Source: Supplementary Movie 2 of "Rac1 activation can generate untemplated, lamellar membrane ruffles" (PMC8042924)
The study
The authors combine lattice light-sheet microscopy, which gives fast and gentle 3D imaging, with optogenetics to study actin-driven membrane protrusions on the dorsal (upper) surface of living cells. They use PA-Rac1, a form of the small GTPase Rac1 that is switched on by blue light.

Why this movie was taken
It is part of the basic test of the photoactivation set-up. Human RPE1 cells (retinal pigmented epithelium) were transfected with mCherry-tagged PA-Rac1. The single colour, on a dark-red to yellow-white scale, is the PA-Rac1 mCherry signal, brighter where there is more of it. PA-Rac1 is found at the membrane, so the signal also outlines the cell surface. Activation is by wide-field 445 nm light, independent of the imaging scan. One panel, a tilted 3D view; a label gives the laser state and reads LASER OFF in the first and last frames. The printed clock runs from 0:00 to 31:21, probably min:s. The printed scale bar reads 8 µm at first and 7 µm at the end.

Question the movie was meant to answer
Does the dorsal surface of the cell change with the state of the activating laser, and if so how and when?

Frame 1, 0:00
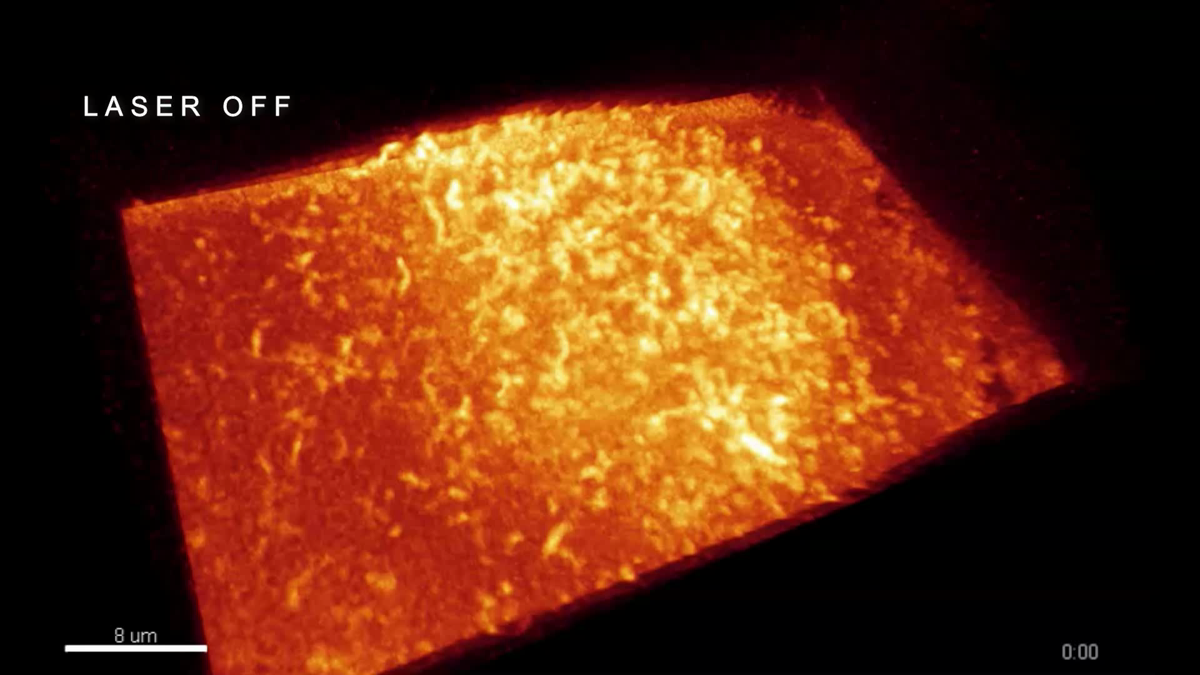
The system is the dorsal membrane of an RPE1 cell and the actin machinery beneath it. Rac1 normally switches on when it binds GTP, then recruits the WAVE complex, which activates Arp2/3 to build branched actin that pushes membrane into lamellipodia and ruffles. In PA-Rac1, a plant LOV2 domain blocks Rac1's effector-binding face. Blue light loosens this block reversibly (PMC4029798). In darkness LOV2 relaxes with a time constant of about 80 s when purified, but 6–7 s in one LOV2 tool measured in living cells (PMC7547724), so the cage should close within seconds to a few minutes. The experiment therefore asks whether light alone can make the dorsal surface ruffle, and whether the surface calms when light stops. mCherry shows where PA-Rac1 sits, not whether it is active.

With the laser off, PA-Rac1 should be mostly caged, and the surface carries only low relief. Short, stubby or slightly curved protrusions, probably microvilli and small folds, crowd the central region and thin out over the flatter flanks, where some stand singly; one small ring-like fold lies at the edge of the crowded area. The central signal may reflect thicker cell body and more folded membrane rather than Rac1 recruitment. No broad, sheet-like ruffle rises from the surface. This is a textured but not bare baseline, perhaps including some leak activity. The straight borders are limits of the imaged volume, not cell edges.

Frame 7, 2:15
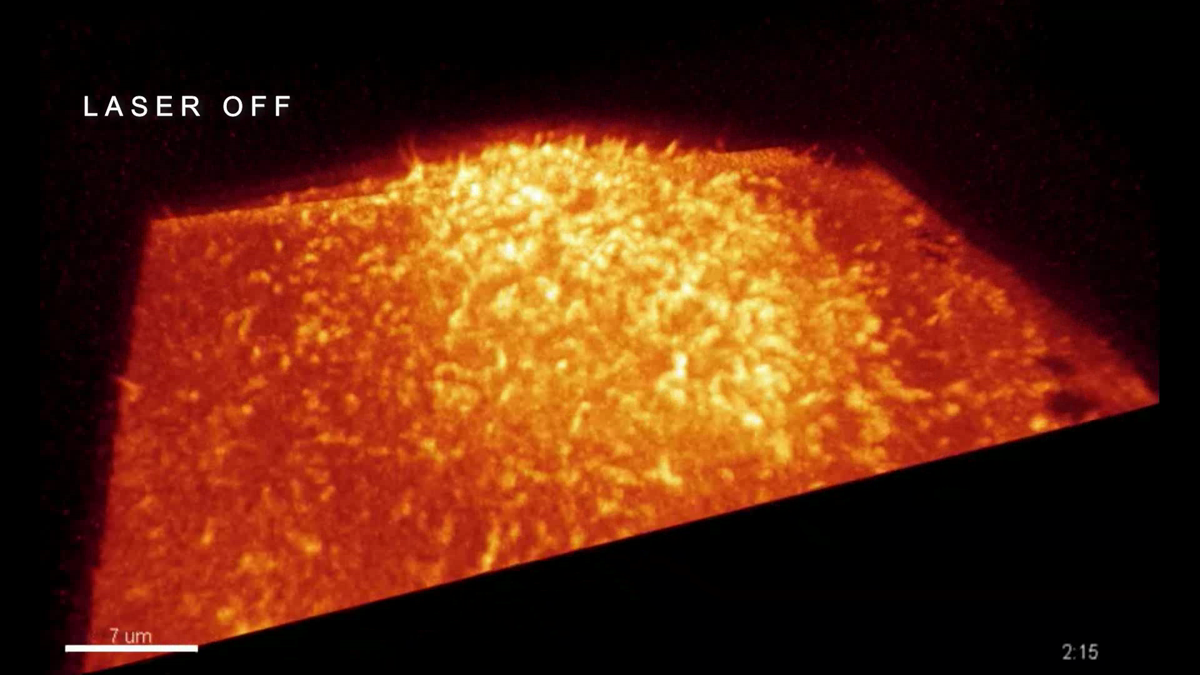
With PA-Rac1 still unlit, the dorsal surface stays in a restless steady state: its small protrusions keep remodelling, but no lasting network of ruffles grows from them. The tilting view now shows the crest of the cell nearly in profile, where thin finger-like projections about a micrometre tall stand off the membrane. This strengthens the microvillus reading for at least part of the texture, and their appearance there owes more to the viewing angle than to new growth.

Not all of the relief is short. On the flatter flank a slender, branched fold lengthens to roughly 4–5 µm by 0:45 and breaks into pieces by 1:07, and at the edge of the crowded centre a thin line of similar length stands out at 1:30–1:52 and shortens by 2:15. The brightest fold near the central region also loses its distinct shape by 2:15. Such turnover within a minute or so probably reflects ongoing actin assembly and disassembly, driven by the cell's own regulators and perhaps slight PA-Rac1 leak. PA-Rac1 stays richest over the crowded centre, with no clear redistribution. Any light response must therefore exceed this moving baseline, which already includes isolated folds of several micrometres.

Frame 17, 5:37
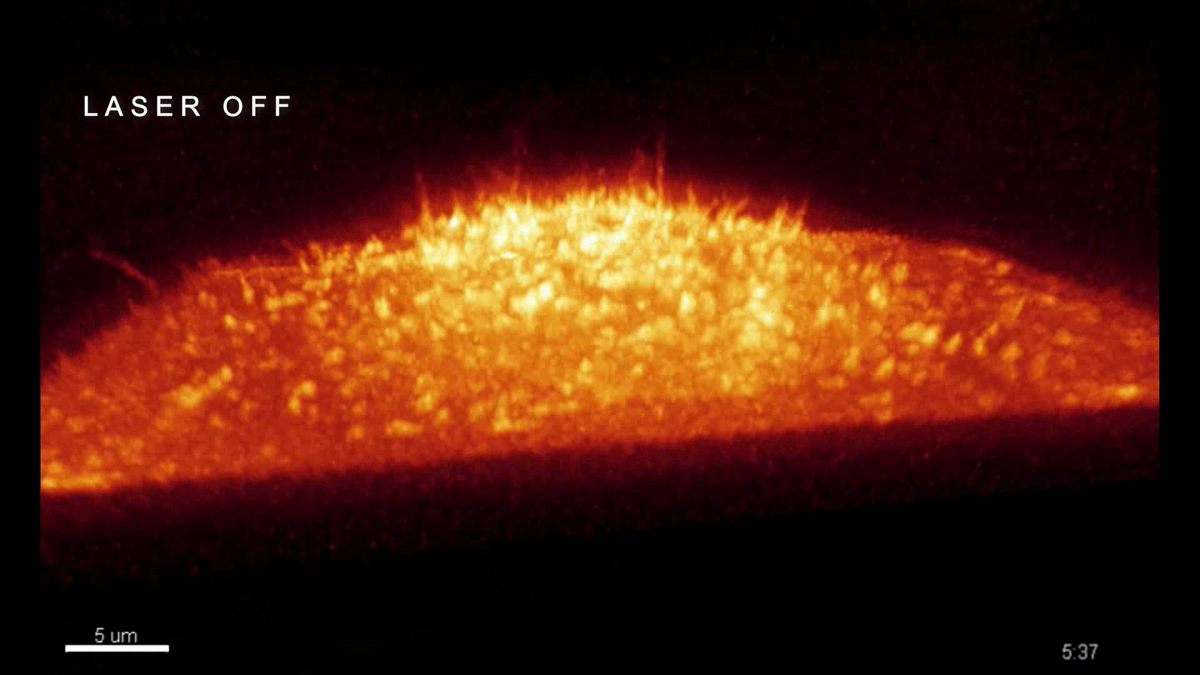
Without activating light, the dorsal membrane keeps making small, short-lived protrusions but still no broad ruffle. The nearly side-on view shows a domed cell body, probably raised over the nucleus, bearing dense thin fingers. Several reach roughly 2–3 µm, so the earlier one-micrometre estimate was too low for the longest. The viewing angle explains part of this, but some may have lengthened. A thin, leaning projection is also visible at the flank by 5:37; a stub stood near there at 2:15, though I cannot prove they are the same. Such slender shapes suggest parallel actin bundles, as in microvilli or filopodia, rather than Rac1-driven branched sheets.

On that flank, scattered spots give way to a short ridge about 3 µm long within the last minute. On the dome, a PA-Rac1-rich cluster brightens toward 4:29, then becomes more diffuse. It could be locally crowded membrane or transient enrichment; neither spreads. The dark baseline therefore includes local bursts of remodelling.

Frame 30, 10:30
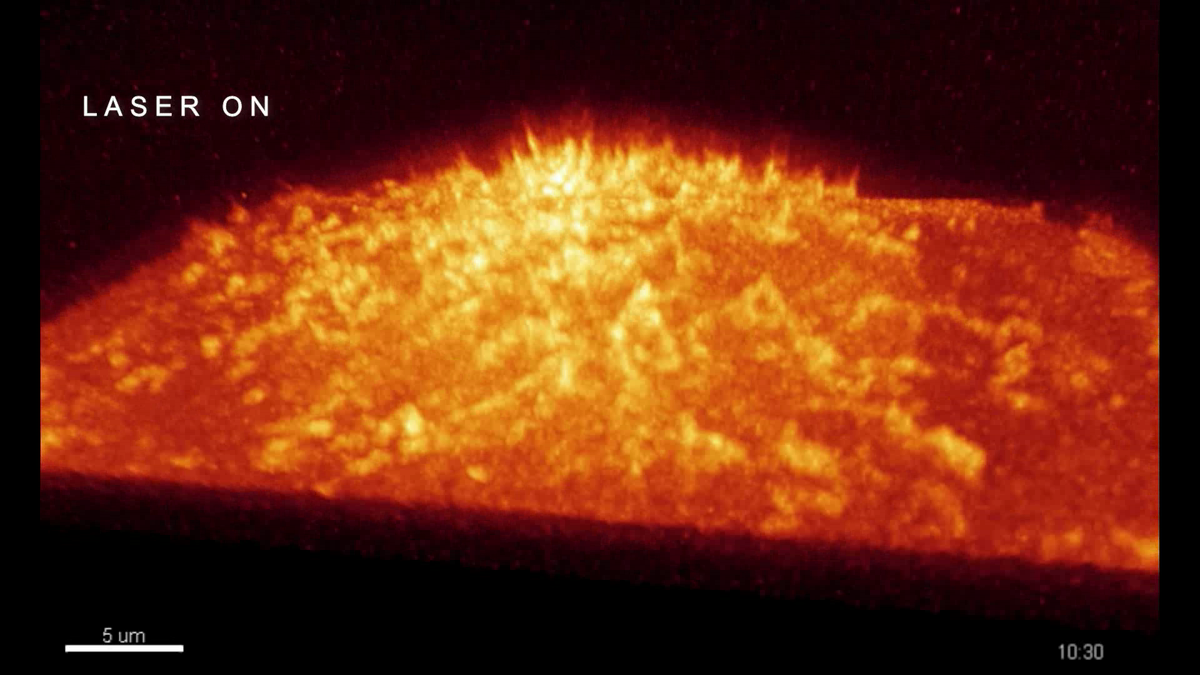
The dorsal membrane now reorganises from small, separate protrusions into longer, connected folds, as expected if light has uncaged PA-Rac1. In the dark the membrane first extends its largest finger so far: a leaning projection of about 7 µm stands off the shoulder of the dome at 6:44 and has collapsed by 7:29, so long thin protrusions need no light. Until 8:37 the flank carries discrete spots and stubs. At 8:59, still unlit, two pieces about 2.5 µm long line up there.

At 9:22, in the first frame marked as lit and at most about 23 s into illumination, ridges already occupy the places of those pieces, and by 9:45 they form branching lines of 5–6 µm. Either light extends folds within seconds, or it extends folds that had begun to gather by themselves; the clock cannot separate these. By 10:30 ridges, arcs and loop-like folds cross the dome and flank. The more face-on view helps reveal them, but similar views at the start showed only isolated folds and no such network.

Uncaged Rac1 probably drives WAVE–Arp2/3 actin branching, which lifts membrane into ruffles. Their stronger signal could be doubled membrane, not extra PA-Rac1. Fingers persist on the crest; the tallest had already become less evident before illumination, so light need not explain their loss.

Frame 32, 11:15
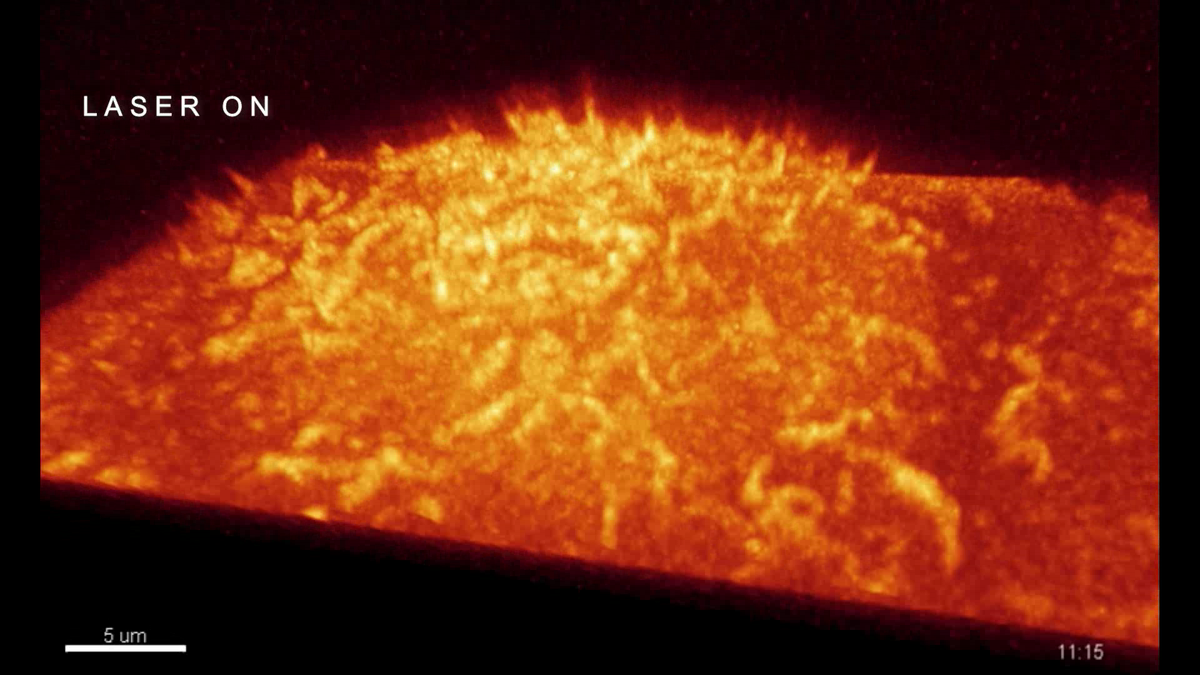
With PA-Rac1 lit for roughly two minutes (1.9–2.3), the dorsal membrane is extending and joining its folds rather than simply adding more. On the flank, a stubby ridge lengthens at one end and bends into a smooth arc of about 6 µm, while separate fragments farther out link into a winding fold. The view is tilting face-on, which exaggerates some lengthening but cannot explain the new curvature and joining. Probably WAVE–Arp2/3 assembly spreads sideways along each fold, recruiting neighbouring membrane.

Remodelling is also subtractive: on the lower dome, long oblique ridges at 10:52 are in shorter pieces by 11:15. So although the light is wide-field, ruffling stays patchy and mobile, perhaps limited by local WAVE, actin supply or membrane tension. A ring-like fold appears beside the arc; it resembles a macropinocytic cup, but no closure is visible. Fingers persist on the crest, so broad folds are added without eliminating them.

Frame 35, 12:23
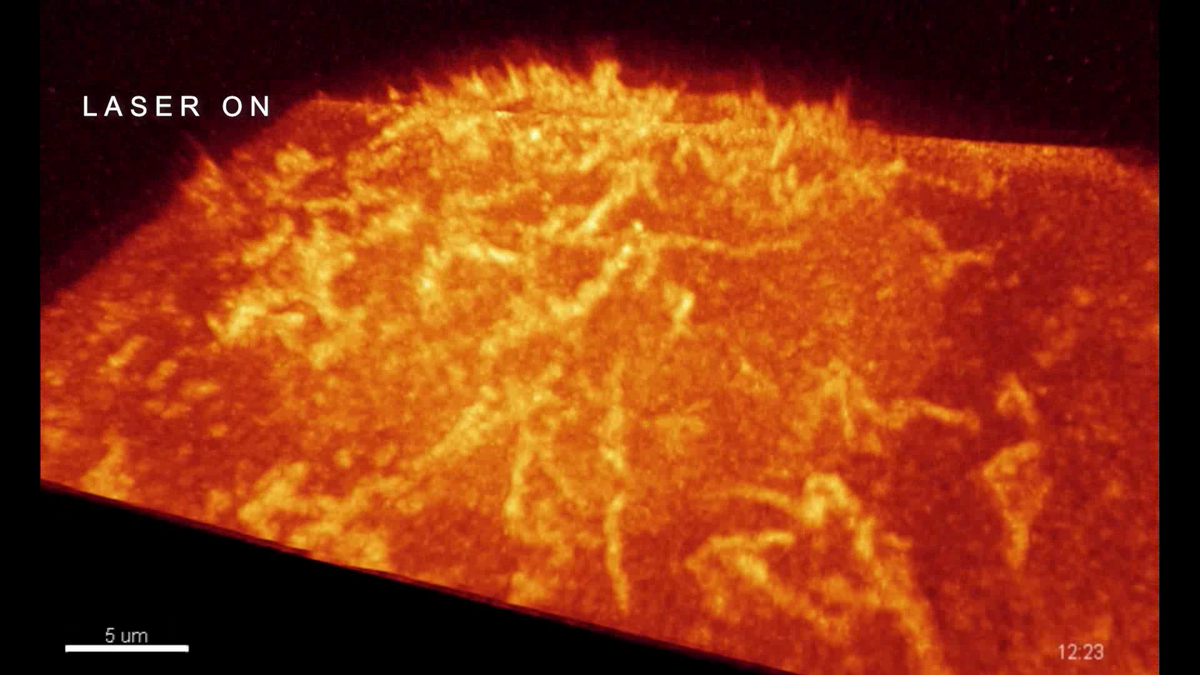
At 3.0–3.4 minutes of light, the dorsal membrane is condensing its crowded relief into fewer, longer ridges with smoother membrane between them. On the dome, short oblique pieces align into ridges about 7–10 µm long, and one line running down toward the flank builds from separate segments, still with a gap at 12:23. This reverses the fragmentation seen at 11:15, so folds are repeatedly broken and rejoined rather than simply growing. Neighbouring actin-rich folds probably merge where they meet, drawing on the same membrane and Arp2/3 supply; the more face-on view also spreads the texture out.

On the flank, a new small ring at the tip of a short ridge appears by 11:38 and joins the long arc by 12:00. The earlier ring opens into a wider, angular fold, which weakens my macropinocytic-cup reading. The outer winding fold becomes a roughly triangular loop about 5 µm long. Fingers still stand on the crest.

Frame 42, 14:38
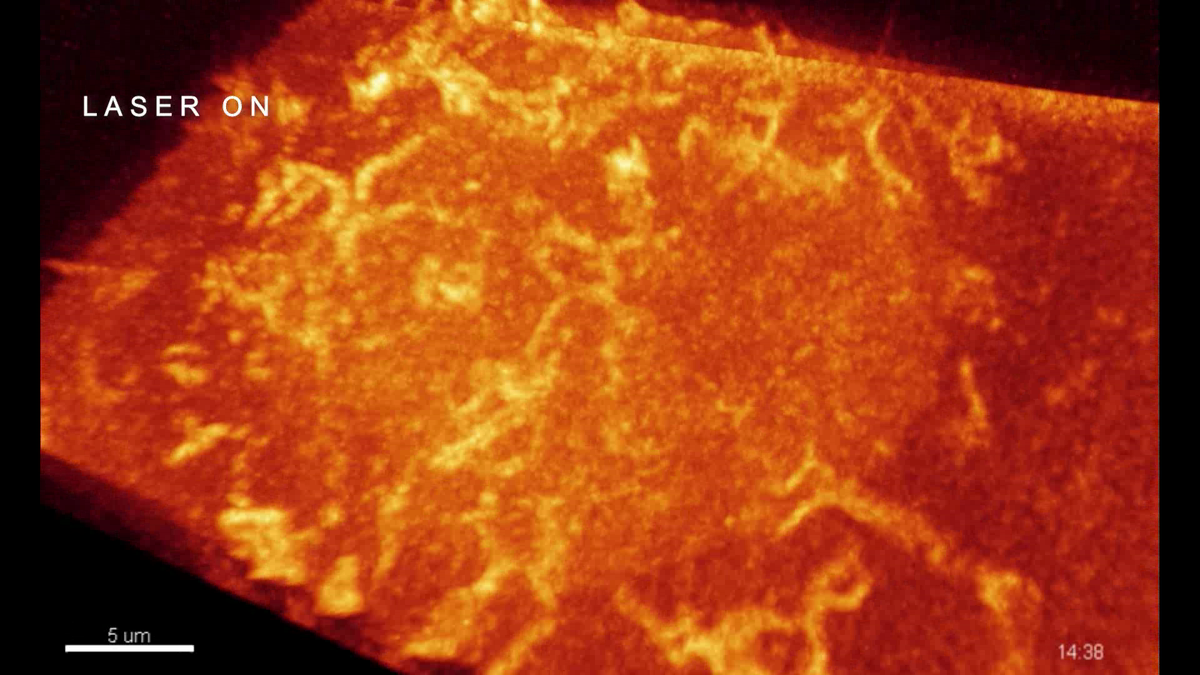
Under continued light, now about 5–6 minutes, the dorsal membrane keeps ruffling by turning folds over rather than piling them up. On the dome, the oblique ridges lengthen into nearly parallel lines by 13:08–13:31, then shorten and break up by 14:38, while the line running toward the flank joins and then fades to spots. The condensation I described at 12:23 was therefore a passing phase.

On the flank, the triangular loop shrinks away by about 13:08. The arc and angular fold bunch into a tangle, spread into a fan, then reopen as a winding fold with a small ring, while a neighbouring zigzag ridge straightens and extends outward to roughly 8 µm. A compact, ring-like patch rich in PA-Rac1 emerges on the dome by 13:31 and persists, perhaps a cup or a crumpled fold.

Individual folds thus last a minute or two, probably because Arp2/3 networks disassemble even while Rac1 stays lit. Part of the dome becomes smoother, with folds mostly around it, perhaps where the nucleus lies beneath. The face-on view no longer allows finger height to be judged.

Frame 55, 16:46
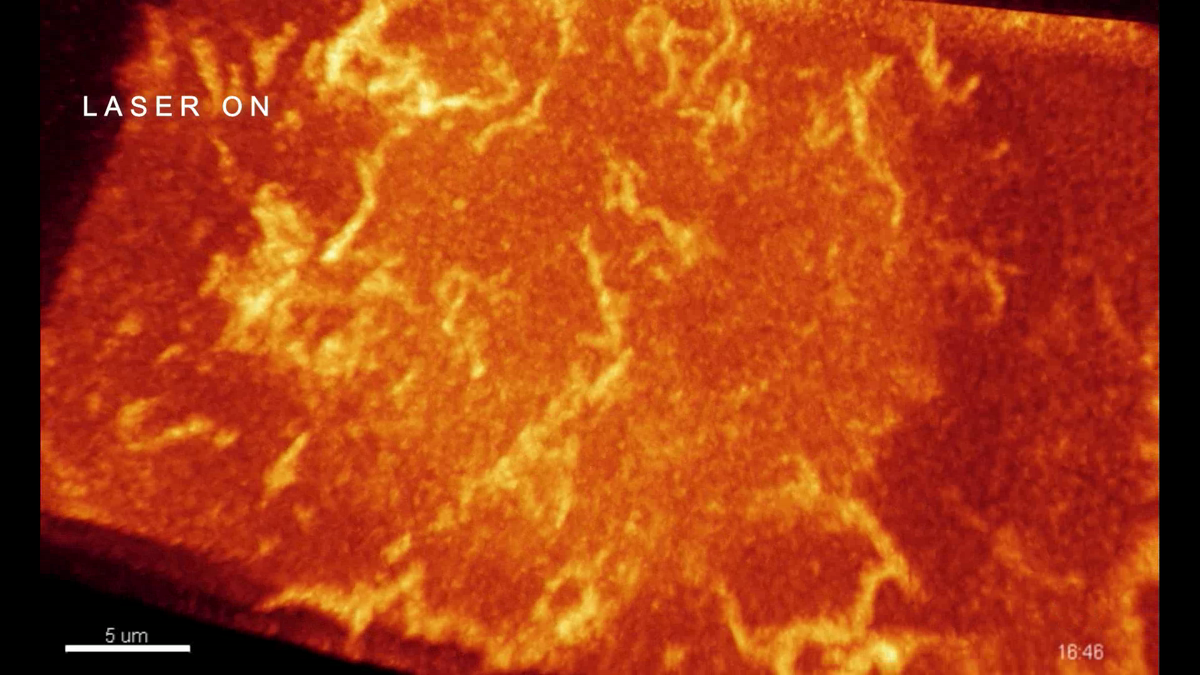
At 7–8 minutes of light, the dorsal membrane is still rebuilding its ruffles, with no sign of exhaustion or of steady accumulation. On the dome, broken oblique pieces align by 15:22–16:03 and join by about 16:47 into one bent ridge roughly 12 µm long, another round of the breaking and joining seen before. The compact PA-Rac1-rich patch opens into loose fragments after 16:03, so it was probably a crumpled fold, with no closing cup visible.

On the flank, the winding fold loses its small ring by 15:22 and, with the neighbouring ridge, borders a smooth patch about 6–7 µm across. On the opposite flank, small spots become a hooked fold and a blunt clump stretches into a pointed one. Active Rac1 probably keeps seeding Arp2/3 networks while older ones disassemble.

The clock then stalls, even stepping back from 16:49 to 16:46, while the view turns, so the unchanged folds there do not show slower turnover.

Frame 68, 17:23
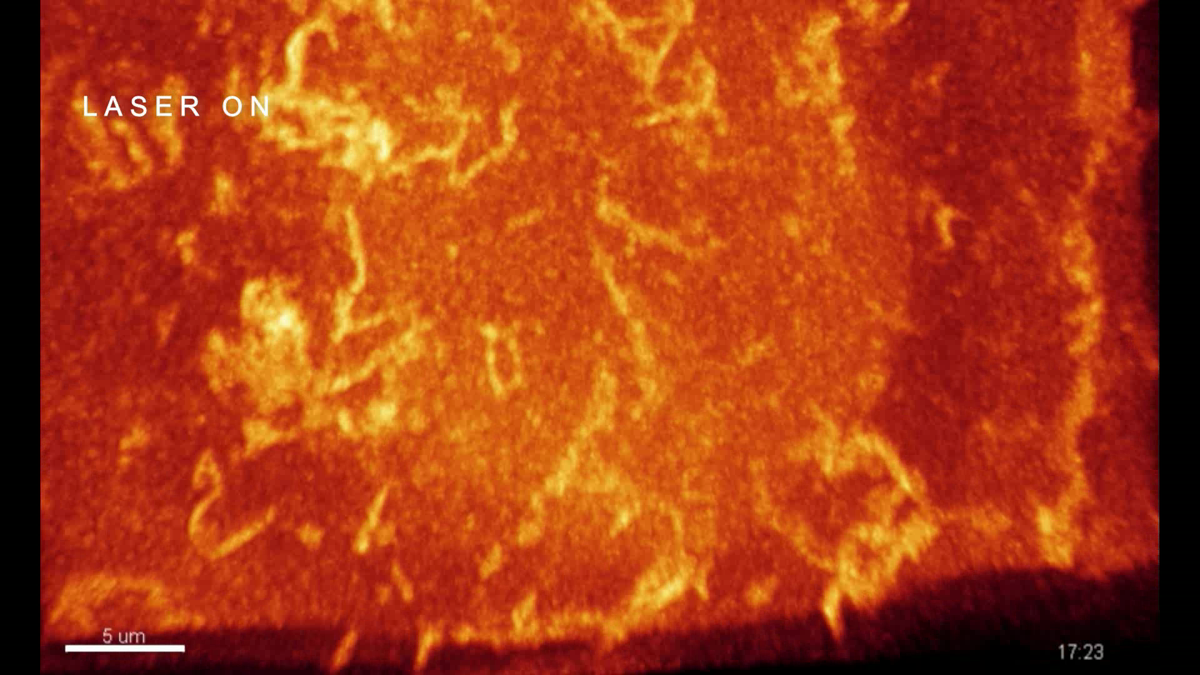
After about 8 minutes of light, the dorsal membrane is still reshaping its ruffles in well under a minute, and growth and loss occur side by side. The fold shapes held while only the view turned, so the differences at 17:23 are mostly real remodelling.

On the flank, the hooked fold becomes a smoother, S-shaped ridge with a small loop at one end, while the pointed clump beside it thins to a narrow streak. The large PA-Rac1-rich patch draws into a rounded, lobed mass, with separate ridges beside it. On the dome, the long bent ridge thins and splits, the angular fold above it fades to a fine line, and loose fragments nearby resolve into a small, open ring. The folds around the smooth patch crowd inward, shrinking it.

Probably Arp2/3 networks are disassembling in some folds while Rac1 drives assembly in others. Patch brightening could be piled-up membrane rather than PA-Rac1 recruitment, and no ring visibly closes into a macropinosome.

